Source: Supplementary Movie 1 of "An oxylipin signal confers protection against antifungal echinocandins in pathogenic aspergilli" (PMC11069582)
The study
The authors study how the pathogenic mould Aspergillus fumigatus responds to echinocandins such as caspofungin, which inhibit synthesis of the cell wall polymer beta-1,3-glucan. They test whether 5,8-diHODE, an oxylipin (oxidised fatty acid) that the fungus makes itself, alters the response to the drug.

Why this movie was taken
It is the vehicle-only control in a set of four (vehicle, oxylipin alone, caspofungin alone, both). Wild-type strain Af293 conidia (asexual spores) were placed in a well of a 96-well plate in liquid YMM medium (glucose minimal medium plus yeast extract) at 37 °C with only the solvents, 1% DMSO plus 1% ethanol; no drug or oxylipin was added. Single panel, greyscale phase microscopy, 10X objective, no fluorescent marker. Images were taken every 15 min for 21 h, starting 3 h after inoculation and ending at 24 h. No clock is printed in the two frames seen. Each distinct image is probably repeated over many video frames. Scale bar 100 µm.

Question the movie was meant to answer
What do wild-type conidia do over this period without drug or added oxylipin, as a baseline for the treated wells?

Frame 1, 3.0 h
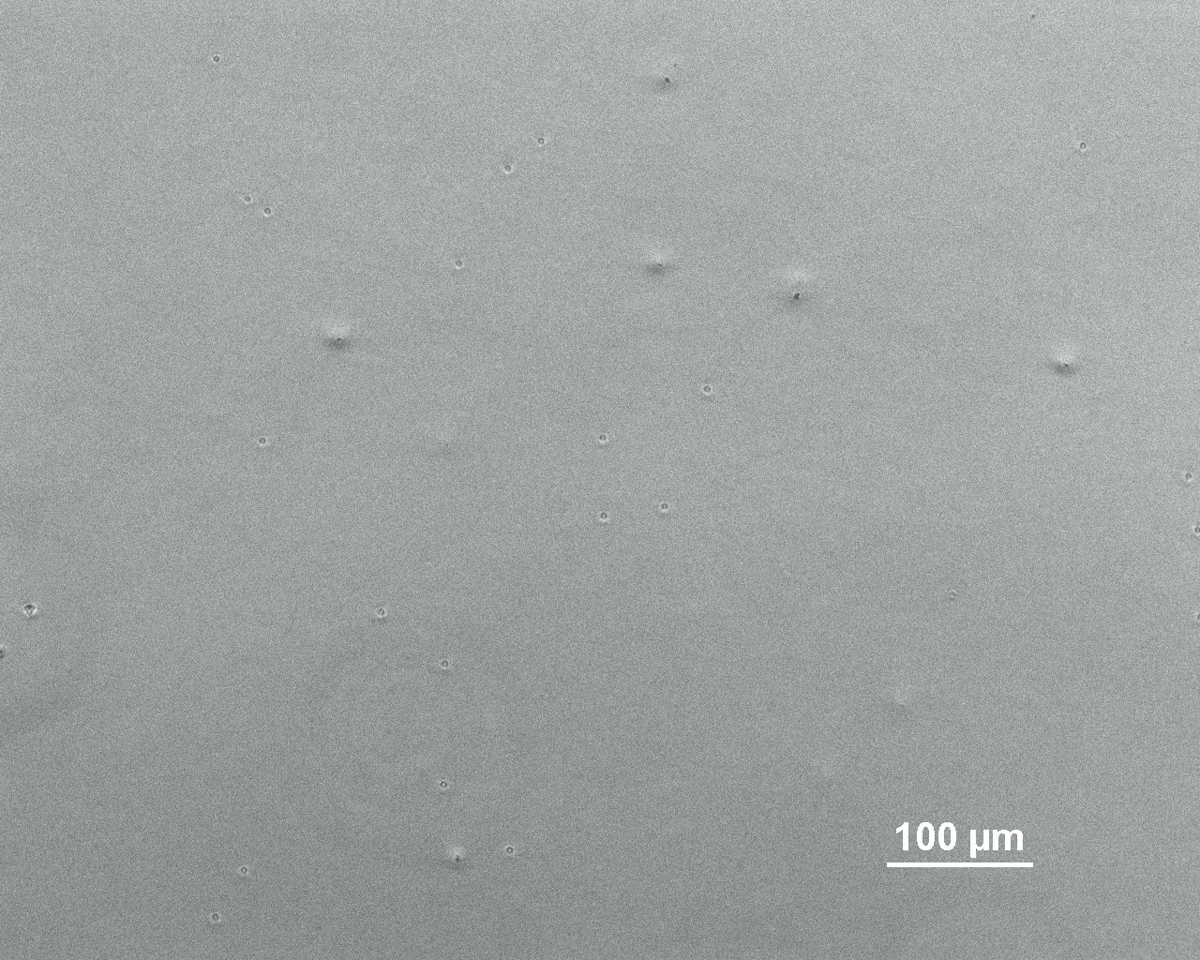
Each *Aspergillus fumigatus* conidium is a dormant, walled spore that can found a whole mycelium. In other work, nutrients and warmth break dormancy: the spore takes up water, resumes metabolism and swells evenly, shedding its hydrophobin rodlet coat. It then sets up a polarity axis and sends out a germ tube. The resulting hypha extends at its tip, where vesicles deliver membrane and wall enzymes, including the beta-1,3-glucan synthase Fks1, and later it forms septa and branches. Caspofungin blocks Fks1, so growing tips, where new wall is laid down, are especially vulnerable to it. The oxylipin 5,8-diHODE is known to promote lateral branching. This well has neither added, so it should show the timing, growth and branching of an unstressed fungus, with only its own oxylipins present.

At 3 h the conidia are still in the pre-polar stage: roughly two dozen small round bodies lie scattered, mostly singly, and none has a visible germ tube. They look a few micrometres across, consistent with resting or early-swelling spores, but one frame at 10X cannot separate these. The smeared bodies are probably spores or particles outside the focal plane. The sparse seeding leaves each spore ample room and nutrients for now.

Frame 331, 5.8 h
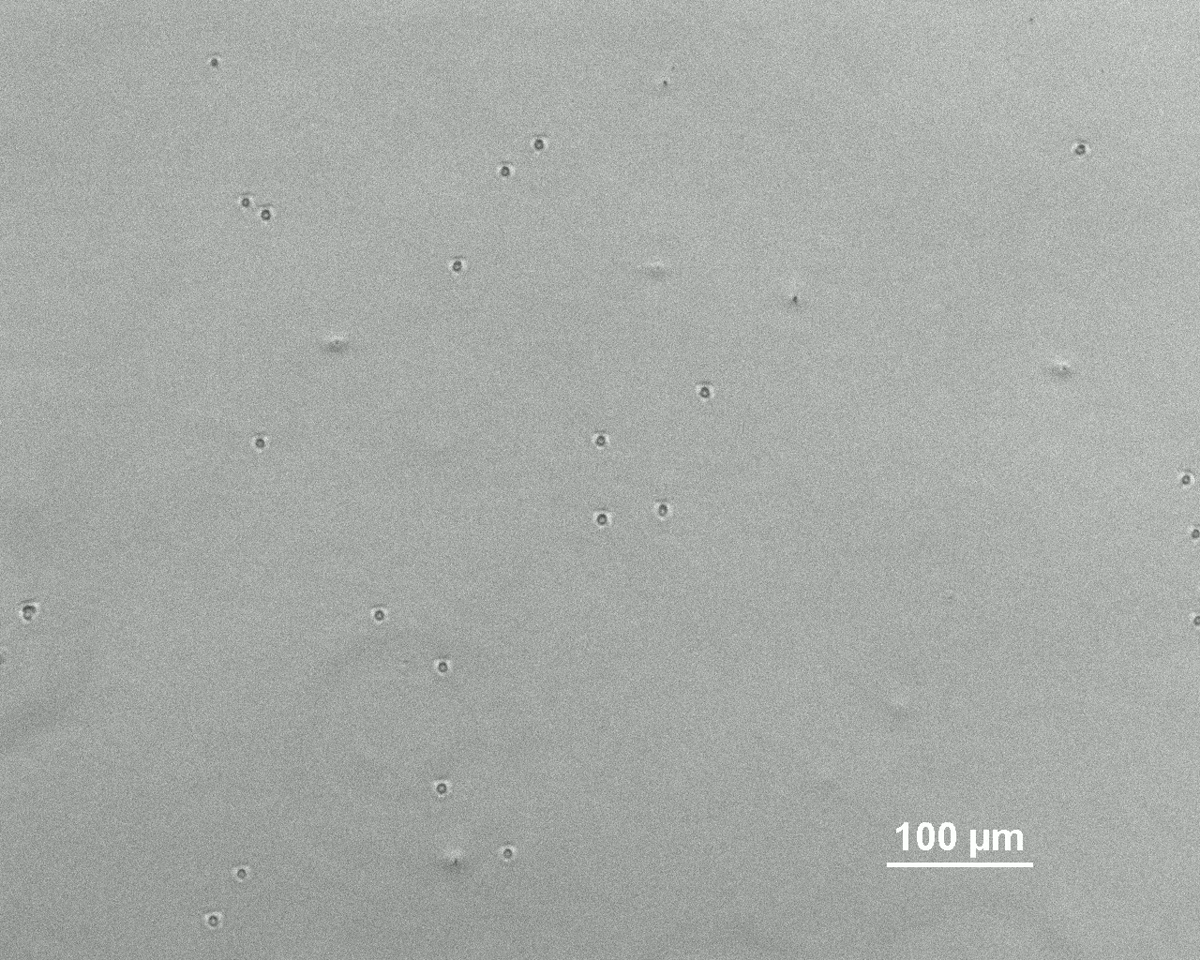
The conidia have broken dormancy and are growing isotropically, expanding in all directions before choosing a site for a germ tube. Nearly every in-focus spore broadens steadily over these 2.8 h, the typical diameter rising from about 4 to 6.5 µm without a sudden step, so the population is responding fairly synchronously to the warm, nutrient-rich medium. The spores also darken, mostly in the first 45 min; a focus change could explain part of that early darkening, but not the enlargement that goes on afterwards at nearly constant contrast, which fits true swelling.

In other work, swelling spores consume stored trehalose and mannitol, take up water, and loosen their wall while inserting new polymer over the whole surface; the same is probably happening here. Spreading growth evenly lets the cell rebuild its cytoplasm before wall delivery is focused on one tip.

No germ tube is evident yet. One spore in the central trio looks slightly oval by 5.8 h, possibly an early sign of polarity. The smeared bodies fade without swelling, so they are more likely debris than the out-of-focus spores I suggested earlier.

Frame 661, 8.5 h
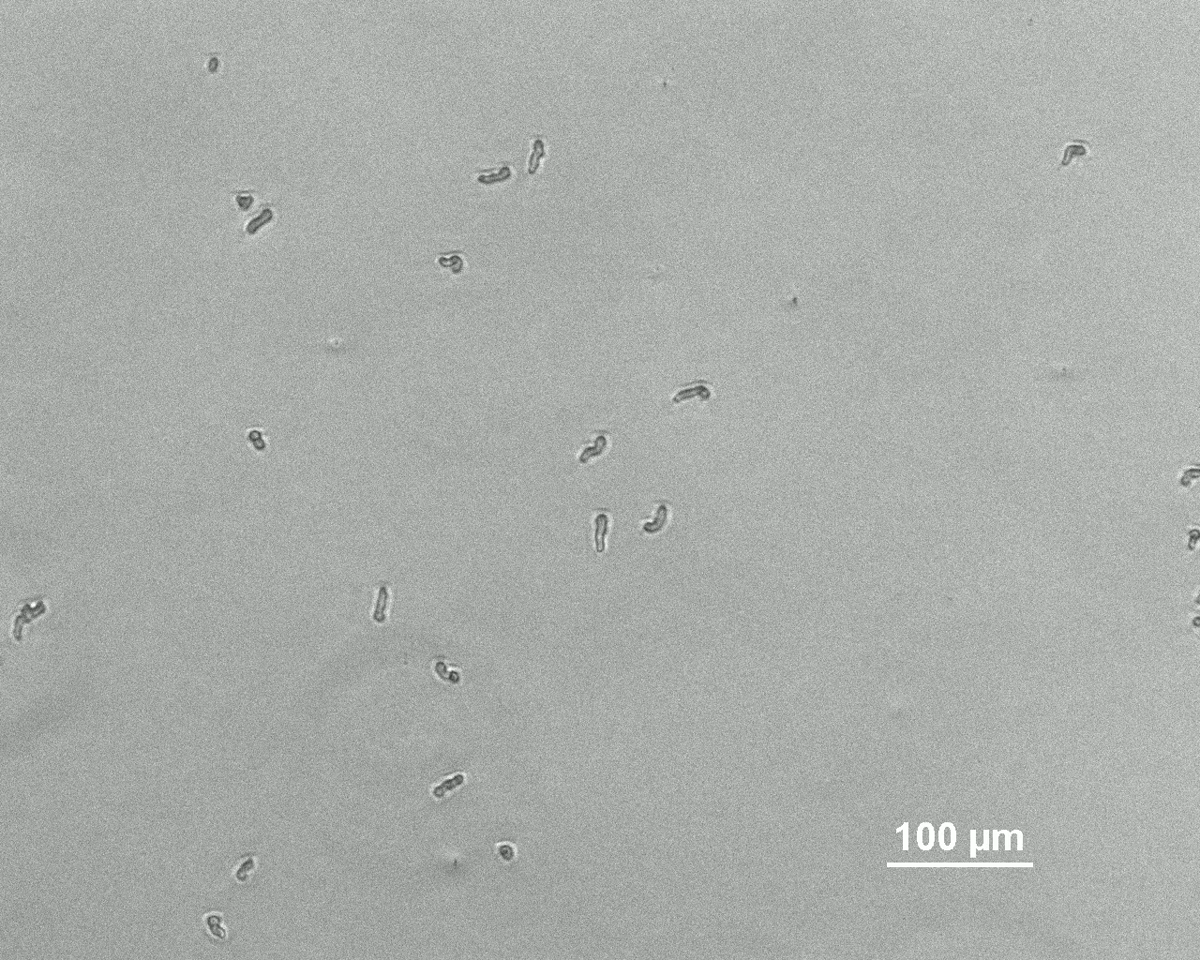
The conidia have switched from swelling to polarised growth: nearly all now push out a germ tube, usually one per spore. Until about 6.25 h they mainly broaden and turn slightly oval. The first become pear-shaped or bulge on one side at 6.5-6.8 h, many more by 7.0 h, and by 8.5 h the most advanced germlings are roughly 25-30 µm long; one in the central trio goes from about 14 to 26 µm in the last hour. In other work, Cdc42-type GTPases mark one cortical site, and actin and microtubules direct vesicles with membrane and wall synthases there. That probably underlies the shift here, making the tip the main site of new beta-1,3-glucan.

The tubes point in varied directions and several bend, so no shared external cue is apparent. Swelling was fairly synchronous but emergence is not: a few spores are still round or oval at 8.5 h, and one has become triangular, perhaps starting two outgrowths. The oval spore in the central trio did elongate, supporting early polarity. The smeared bodies have not germinated, consistent with debris. No lateral branches are clear yet.

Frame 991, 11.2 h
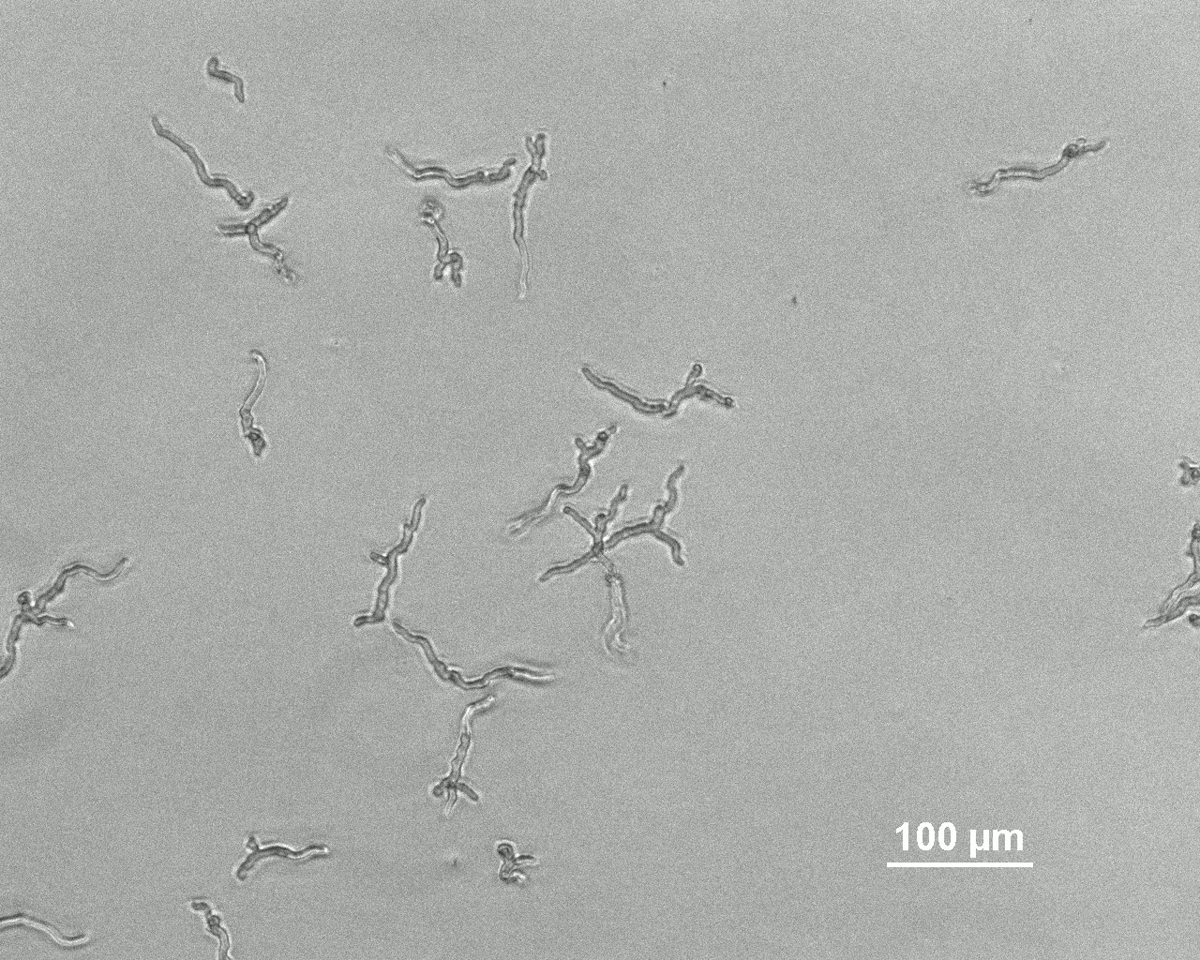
The germlings have become young branching hyphae, each gaining growing tips as well as length. Elongation is modest until about 9.5 h, then speeds up: one germling in the upper centre goes from about 21-25 µm at 8.5 h to roughly 110 µm, its rate rising from about 15 to 40 µm per hour. A larger cytoplasm can probably feed more wall- and membrane-bearing vesicles to each tip.

In the central pair, one germ tube reaches its neighbour at about 10.0 h. From 10.5 h a tip extends in the same line on the far side, so the tube most simply crossed over and kept growing rather than stopping. True outgrowths also appear in this pair from about 10.3 h, and by 11.2 h most germlings have two or more tips. Some emerge along the tube as lateral branches; others arise near the spore, probably as second germ tubes. In other work, branching follows nuclear division and septation, neither resolvable here. This branching needs no added oxylipin, though the fungus's own 5,8-diHODE could contribute, since added 5,8-diHODE induces lateral branching in this strain (PMC7557911).

Late spores have now germinated too, so they were delayed rather than dead. The triangular spore has sent out one long main tube and as yet no clear second one. Some tips blur as they grow out of focus, so measured lengths are minimums.

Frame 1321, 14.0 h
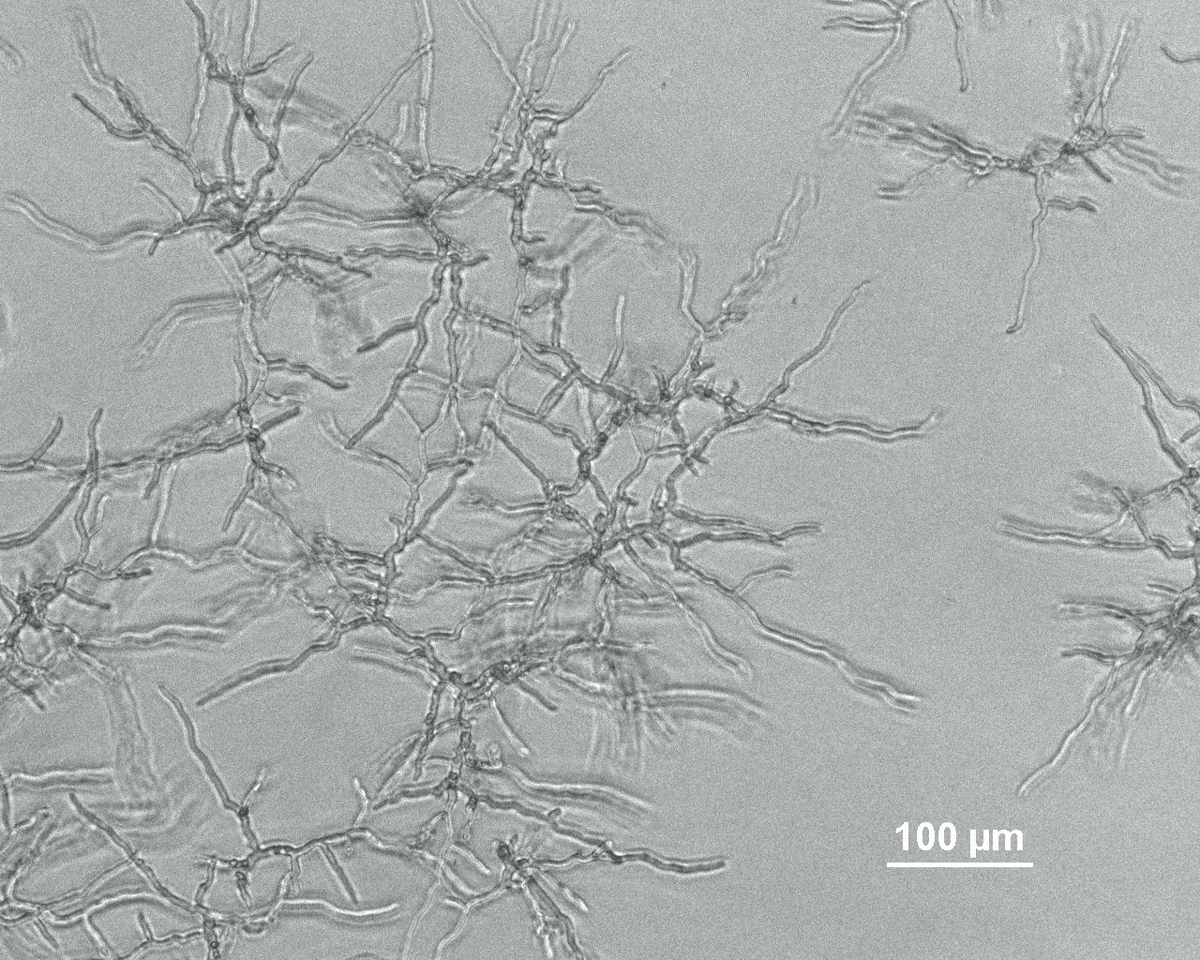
The germlings have become mycelium: each tip keeps extending while hyphal segments behind it start new tips, so biomass climbs steeply. New branches already appear at 11.5-12.0 h and multiply from then on, along older segments and around the spores; the triangular spore now adds a second tube, so it did make two outgrowths, the second about three hours after the first. Leading tips now advance at roughly 50-70 µm per hour. In other work, septation leaves compartments with their own nuclei that can restart polarity, and tip vesicle supply comes from a long stretch of hypha behind. Both probably operate here, with each added tip opening another site of wall synthesis.

By 14.0 h neighbouring colonies interlace in the centre, while outer hyphae run fairly straight into empty medium, possibly avoiding crowded, depleted areas, though simple outward growth would look similar. More hyphae meet from about 12.0 h and at several meetings one continues beyond the other, but crossing cannot always be told from fusion here. Late germlings have branched profusely too. No tip visibly bursts, and branching is vigorous without added oxylipin, so drug- or oxylipin-treated wells should be judged against this high baseline.

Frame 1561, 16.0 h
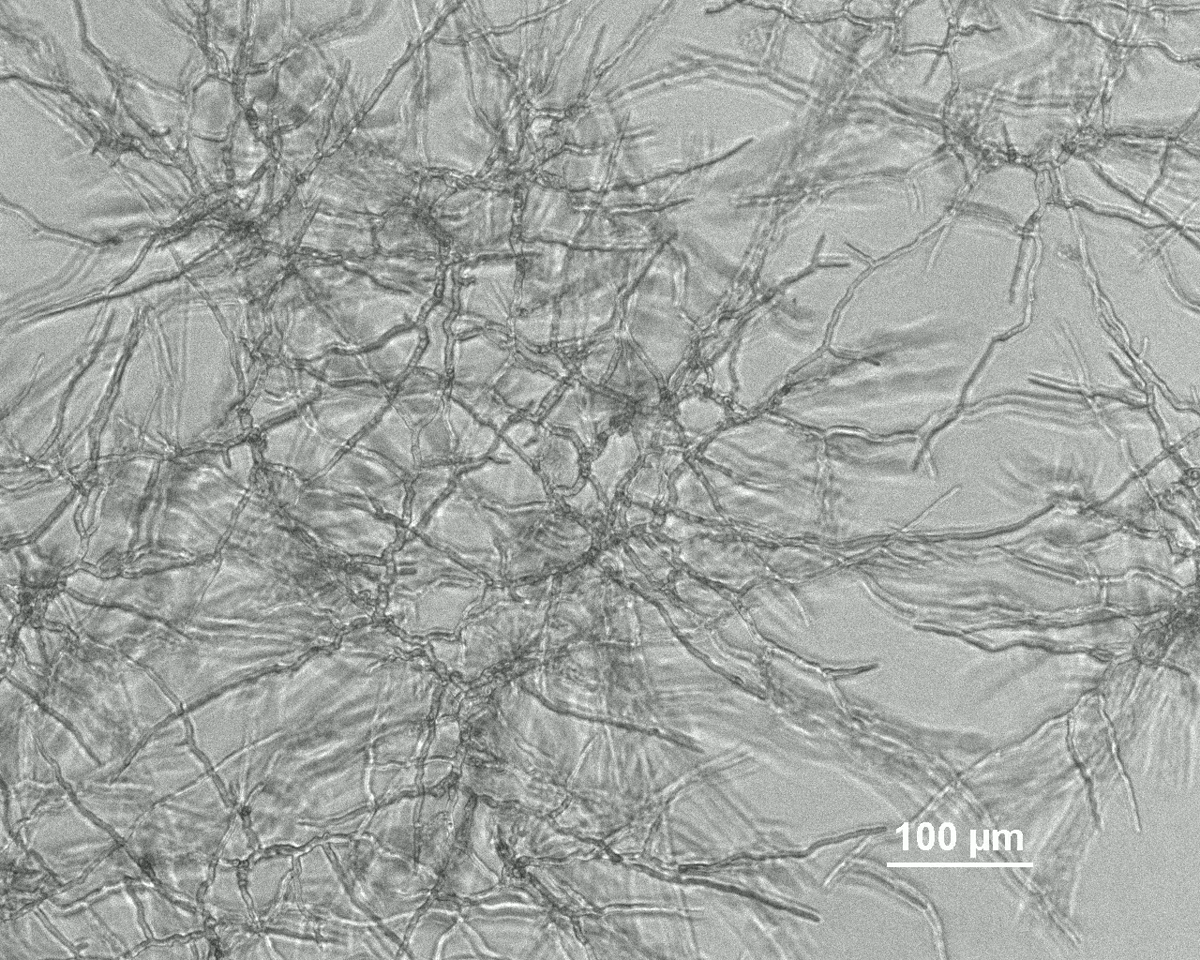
The separate colonies are merging into one mycelial network as leading tips colonise the remaining medium and new branches fill the spaces behind. The right-hand colonies were isolated at 14.0 h, but by 16.0 h their hyphae interdigitate with those from the centre. Two facing tips from neighbouring colonies meet at about 14.8 h and carry on across each other; another tip reaches a hypha at about 15.4 h and is beyond it by 15.8 h. Contact therefore does not stop these tips, and the avoidance of crowding I suggested earlier gains no support; outward growth may simply continue until neighbours overlap.

A trackable lower tip gains about 110 µm in 2 h and speeds up, from about 45 to 70 µm per hour; a central one reaches roughly 85. Total growth still climbs because many tips extend at once, each probably supplied with vesicles and cytoplasm from the hyphae behind it. Across the field, the change from one 15-minute image to the next rises smoothly and levels off from about 14.5 h, without synchronised bursts.

Growth is also filling depth: blurred hyphae thicken over the older mesh, so in-focus length underestimates biomass. Crossing and fusion are often indistinguishable, and no tip bursting or growth arrest is evident.

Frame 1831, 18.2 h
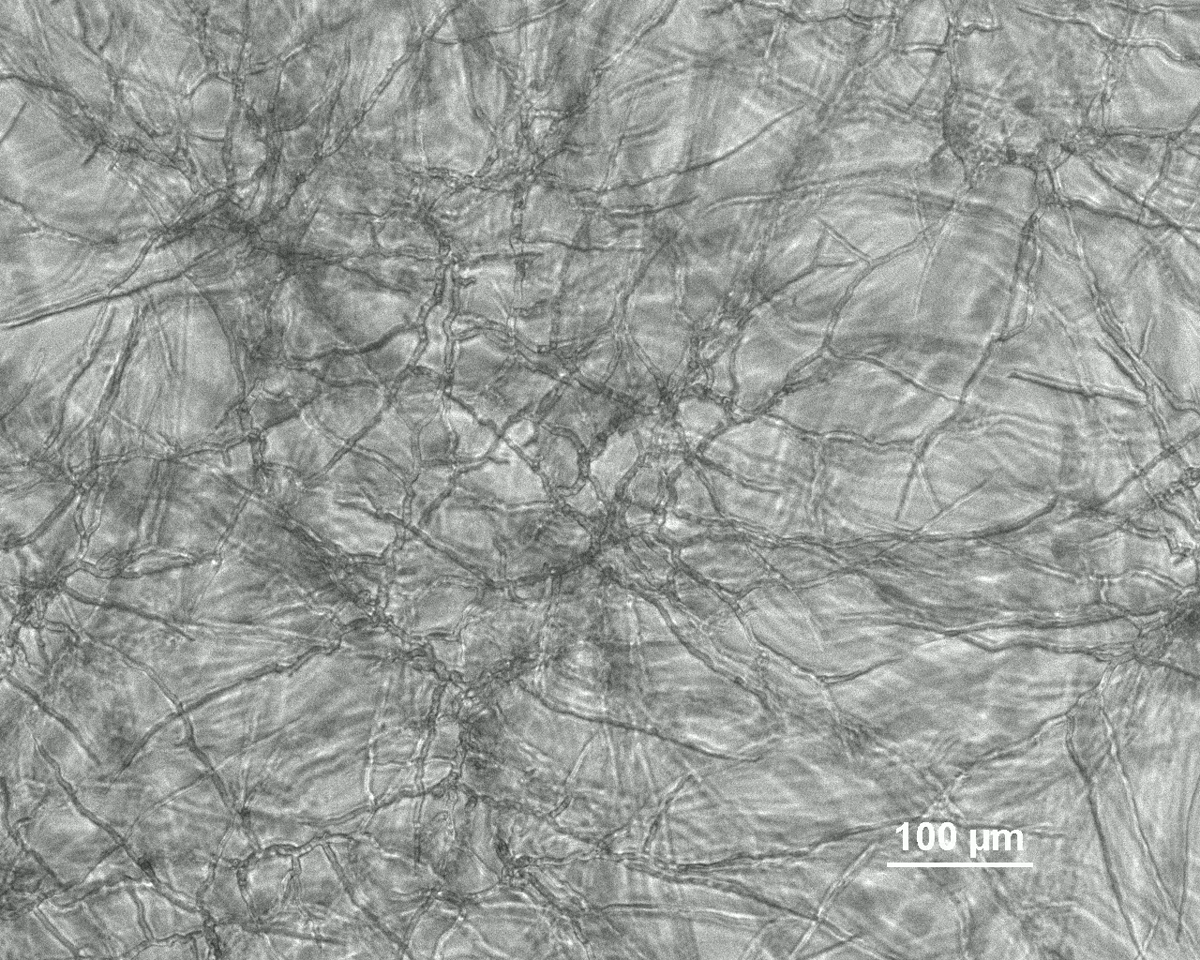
The mycelium is now thickening in depth more than it spreads along the focal plane. Open medium remained between the right-hand colonies at 16.0 h, but blurred hyphae cross most of those gaps by 17.0-17.5 h, and the layered mat fills almost the whole field by 18.2 h. The older in-focus network keeps its layout, with no visible bursting or breakdown.

Tips are no longer equally active. At the lower right, where medium was still open, two hyphae run outward at roughly 60-70 µm per hour and leave the view by about 17.5 h, so they have not slowed at all. Several short tips inside the mesh gain only about 15-35 µm over 2.2 h, one forked branch mostly before 16.8 h. Another enclosed branch gains about 50 µm by 17.0 h, then only about 12 µm more as it approaches a hypha lying across its path. My earlier view that tips had not slowed therefore no longer holds for these enclosed ones. Oxygen or nutrients may be running low beneath the mat, or the fungus may be directing resources to better-placed tips; tips tilting out of focus could exaggerate the difference. Total biomass still appears to rise, but overlap now hides new branches.

